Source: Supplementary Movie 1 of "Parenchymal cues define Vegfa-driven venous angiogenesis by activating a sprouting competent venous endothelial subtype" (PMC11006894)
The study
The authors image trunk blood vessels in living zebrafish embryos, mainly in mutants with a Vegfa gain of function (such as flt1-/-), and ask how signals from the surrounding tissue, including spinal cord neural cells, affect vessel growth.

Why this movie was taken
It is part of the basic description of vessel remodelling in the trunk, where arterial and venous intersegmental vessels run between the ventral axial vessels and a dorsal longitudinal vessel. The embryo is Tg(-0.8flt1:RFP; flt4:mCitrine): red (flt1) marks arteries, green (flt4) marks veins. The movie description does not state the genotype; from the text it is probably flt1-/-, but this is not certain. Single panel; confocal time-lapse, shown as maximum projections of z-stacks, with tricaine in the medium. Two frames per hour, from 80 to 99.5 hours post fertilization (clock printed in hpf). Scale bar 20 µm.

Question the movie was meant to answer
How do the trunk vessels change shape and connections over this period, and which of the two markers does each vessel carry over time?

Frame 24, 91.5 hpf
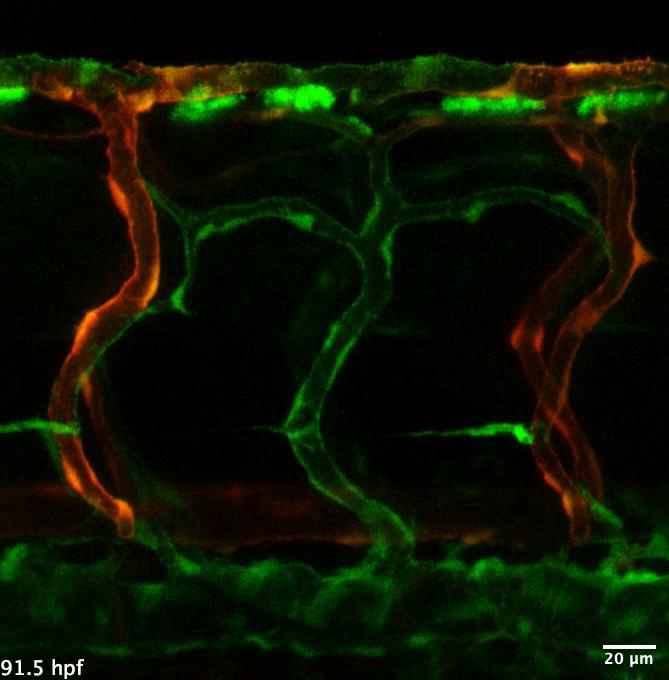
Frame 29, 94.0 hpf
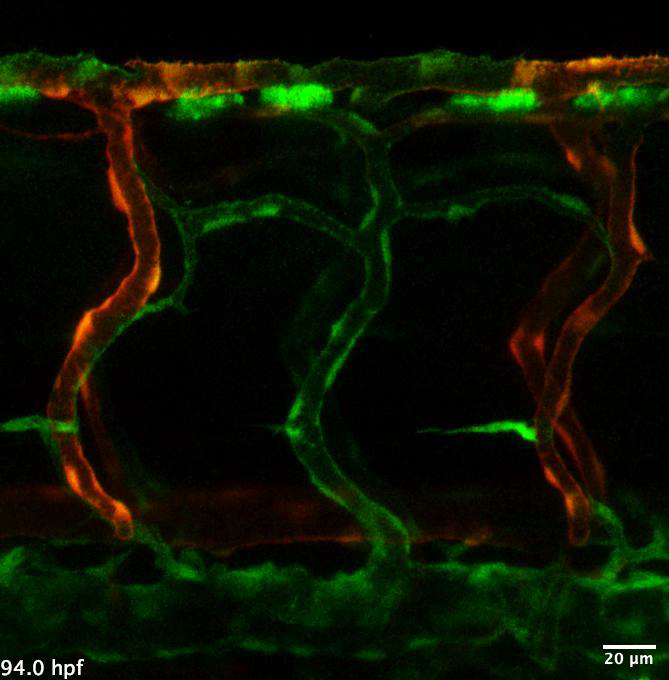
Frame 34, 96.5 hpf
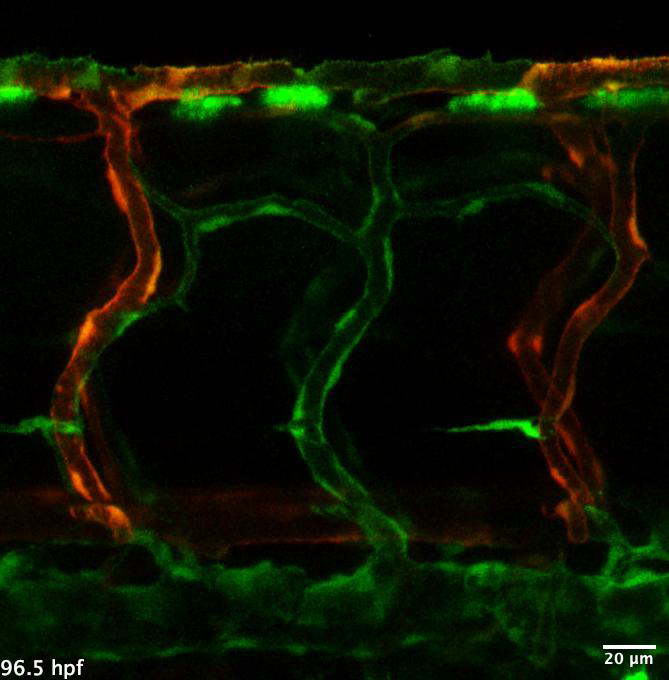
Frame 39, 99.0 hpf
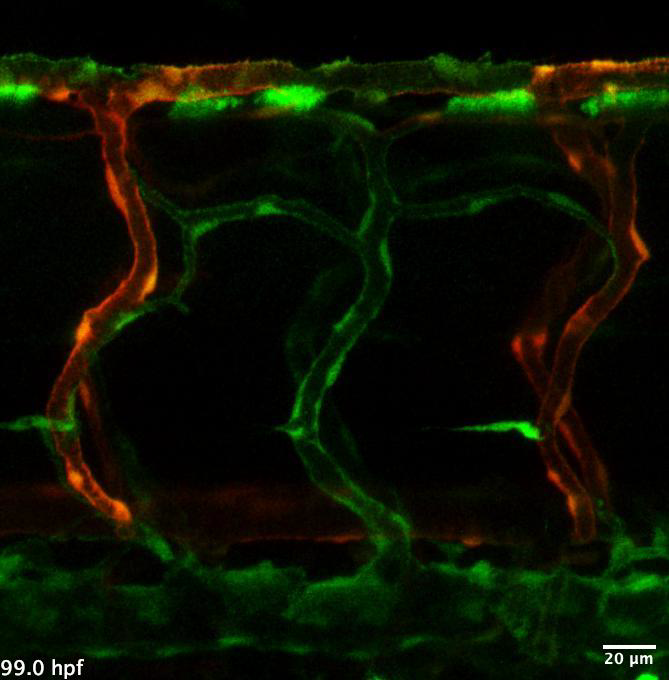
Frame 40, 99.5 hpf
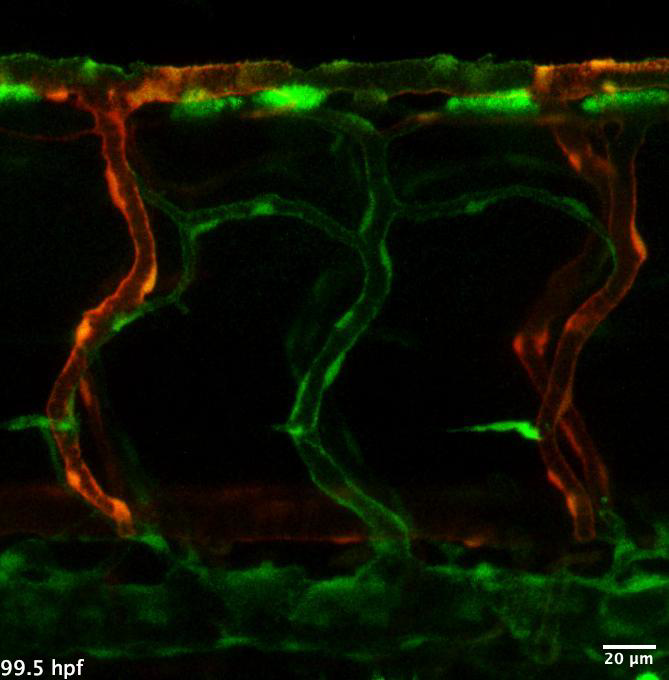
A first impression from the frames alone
A venous-profile cell body crosses the new link and stops on the artery without visible flt1. The frames show an flt4-bright body pass from the corner of the loop through the link by about 94.5 hpf, lie over the arterial wall by 96 hpf and remain there. This may be a venous cell joining an artery during anastomosis and keeping its reporter. In earlier trunk remodelling, vein-derived cells are known to contribute to arteries. Lying on the outside of the artery is equally possible in a projection.

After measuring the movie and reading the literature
A vein-marked cell moves onto an artery's wall
In one zebrafish embryo, as a new side vessel from a vein joins a neighbouring artery, one cell body carrying the vein marker slides through the connection and stops in line with the artery's wall, where the red artery marker had already faded; whether the cell truly becomes part of that wall is not proven.

One event, in one embryo, at 1 of 3 artery contacts. What is missing comes first: no junctions, nuclei or z-stack, so membership of the artery wall cannot be proven here, and no other movie opened shows this stage.

The movement itself is real. As a sprout from a vein connects to the left artery, a bright vein-marked body slides from the sprout's fork down its ventral prong, waits at the loop corner, passes through the link and lies at the artery edge from about frame 32 to the end. It moves about 19 µm between frames 24 and 36 and does not return. A thin green line had already spread along the artery from about frame 17.

The first reader could not decide between joining the artery and lying on its outside. The red channel narrows this. Under the green line, artery red falls from 91/71/48/39 to 46/30/27/24 in four successive 5 µm bins. Adding the same green over unchanged red, with recompression, would have left most of that red visible. At the dorsal link, green lies beside the same artery and a red rim stays resolved. The body does not bulge out. I therefore put membership of the wall, including a cell that bridges the junction, at about 65%.

Several results limit this. The red fades about 4 h before the body arrives. It does not recover at 15-20 µm when green leaves. The wall was dim to begin with. The dorsal control also loses red, and the right artery was dimming before contact. Arterial cells may thus have withdrawn by themselves. 'No flt1' means no red beyond that of the artery behind, and slight late onset is possible.

The paper uses this embryo to show flt4 in sprouts until they connect; its stills stop before the crossing and carry a clock about 8 h younger. It reports that nuclei in the link rise after connection, by migration from the ISVs, the opposite direction.

The general principle is known. The nearest work shows cells moving from veins towards arteries in the zebrafish trunk, with arterial vessels gaining cells through the dorsal vessel; vein-derived cells also form arteries in fin and retina. What remains new is a single case: a vein-marked cell reaching an existing artery through an ectopic link. The raw z-stack of this movie, if kept, would be the first check.

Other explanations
1. Arterial cells retract or thin on their own, and the green cell lies over the bared or dim wall: about 20%. For: red fades hours before the body comes and does not recover where green leaves; an arterial bright body also shifts along this wall. Against: fading coincides in time and place with the green line.
2. The cell simply lies on the outside of an intact red wall: about 10%. For: projection only. Against: the overlay simulation and dorsal link, no bulge.
3. The cell still belongs to the link, its body in a widened mouth. For: stays within about 5-15 µm of the link, with a green tail joining it at frame 40. It overlaps with the best explanation and cannot be separated without junctions.
4. In-place flt4 onset in an arterial cell: under 2%; the body is followed in.
5. Artefact (drift, saturation, compression, bleaching): under 3% for the movement. Bleaching adds to the red decline but is smaller in controls.
6. Pericyte or macrophage: about 3%; the body moves inside the sprout's outline with the sprout's marker.

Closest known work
Nearest: PMC8918813 (opened, passages): in the zebrafish trunk, cells migrate from veins towards arteries; 60% of arterial ISVs gain one or two cells from the dorsal vessel. Same: vein-to-artery flow of cells into arterial ISVs. Different: up to 44 hpf, via the DLAV, nuclei without a venous marker. Left as new: entry through an ectopic lateral link, with the venous reporter kept, one case.
PMC4275597 (opened, passages): vein-derived tip cells form arteries in regenerating fin and mouse retina; new arteries, not an existing one.
PMC6294260 (opened, passages): venous cells displace arterial cells in future veins; no migration seen in arterial ISVs.
PMC5234075 (opened, passages): flt1 mutants, 95% of patent ectopic venous sprouts join an arterial ISV; no cell entry seen in passages read.
PMC6737902 (opened, passages): transient links between venous sprouts and future arteries. PMC5123865 (opened, passages): ectopic venous sprouts fuse with ISVs.
PMC6119192, PMC4401640: abstracts only.

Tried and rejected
A continuity tracker lost the body at frame 19 and jumped to another bright body; later values unused. The first edge finder included the dorsal link in the outline there, so fixed wall segments were used. My earlier implication that the arriving cell removes the red wall is dropped: red fades before it arrives. Movies 3, 4 and 5 were opened as possible repeats or controls and contain no finished link to an artery in view. In-place flt4 onset and simple overlap with compression were tested and not supported.

